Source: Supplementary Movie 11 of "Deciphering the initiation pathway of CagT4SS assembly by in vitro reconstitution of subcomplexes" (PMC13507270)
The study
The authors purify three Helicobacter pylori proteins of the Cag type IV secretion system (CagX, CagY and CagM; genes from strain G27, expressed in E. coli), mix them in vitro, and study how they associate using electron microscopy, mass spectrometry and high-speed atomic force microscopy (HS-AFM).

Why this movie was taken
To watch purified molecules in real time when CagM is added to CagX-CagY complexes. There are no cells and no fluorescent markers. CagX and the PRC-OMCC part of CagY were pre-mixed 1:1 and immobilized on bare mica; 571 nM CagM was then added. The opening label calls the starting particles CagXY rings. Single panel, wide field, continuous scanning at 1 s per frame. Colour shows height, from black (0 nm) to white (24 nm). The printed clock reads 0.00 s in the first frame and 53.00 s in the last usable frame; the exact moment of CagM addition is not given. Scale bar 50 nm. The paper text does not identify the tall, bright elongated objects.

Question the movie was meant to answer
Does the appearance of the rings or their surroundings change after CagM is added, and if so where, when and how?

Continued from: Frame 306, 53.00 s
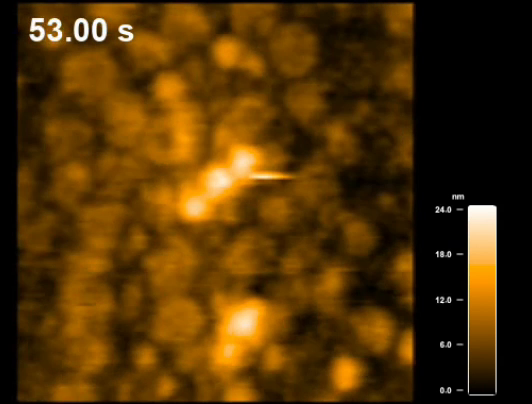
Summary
CagX and CagY form the ring-shaped framework of the Cag secretion machine's core, and in the bacterium CagM sits in its outer part. Here preassembled CagX-CagY rings meet CagM on mica, without membrane or other partners. From 0 to about 25 s, isolated rings stay near 20 nm wide, matching the 18.5 nm periplasmic ring (PMC6620104), while loosely held protein around the tall objects rearranges reversibly. Individual rings then broaden, mostly within one or two scans: upper left at 26 s, lower right at 29 s, upper-left corner at 37 s, its neighbour at 46 s, an upper-edge ring at 44–47 s and upper right at 50 s. They reach roughly 25–35 nm with no loss of height, so protein is added. Beside the lower tall object, the foot of a protein column becomes a wide disc at 36 s. Collars are not fixed: the upper-left ring loses most of its gain by 33 s, the lower-right one shrinks at 39–40 s and recovers, and the corner one narrows and widens repeatedly. The likeliest process is infrequent, reversible recruitment of CagM to ring peripheries, building incomplete or complete outer rings.

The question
Yes, with one limit. Ring appearance changes: separate rings, scattered over the field, broaden from about 20 to 25–35 nm, after 26 s and one by one. The 0, 8 and 22 s frames show the narrow starting rings; the corner, its neighbour, upper-edge and upper-right rings and the disc are broad at 53 s. The surroundings also change, mainly on the left, where the typical surface rises by about 1.5 nm between 25 s and the end, but no continuous layer forms. Probe blunting should widen all particles together, and that did not happen. The limit is identity: this movie has no label, no control of its own and no known addition time. Companion movies help. A CagX-CagY ring scanned without CagM opens and breaks apart without widening, rings given the CagM-DEK mutant form no such collars in three minutes, and a single ring with CagM carries an outer ring whose parts come and go.

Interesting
1. Rings wait tens of seconds, then widen almost at once. Independent binding at ordinary rates would fill all rings over the same few seconds, so staggered jumps suggest rare nucleation followed by cooperative joining, or docking of a CagM oligomer. Moderately confident about the abruptness, less about its cause, since slow delivery could explain the first wait. Test: time many conversions across CagM concentrations with a known addition time, at faster scan rates, and measure CagM's oligomeric state in solution.

2. Collars can shrink while the inner ring survives, and some later recover. Without CagT and Cag3, CagM may be held only weakly; in bacteria lacking CagT the outer part of the core is also disordered while the periplasmic ring persists (PMC11024343). Moderate confidence that collars shrink, lower that CagM leaves by itself, because the probe may push it off. Test: add CagT, and compare continuous with intermittent scanning.

3. The upper tall object keeps three lobes spaced at about one ring diameter, perhaps a chain of stacked or upright rings. The persistence is clear; the identity is a guess. Test: tomography of the same mixture, with tagged CagX and CagY, before and after CagM.

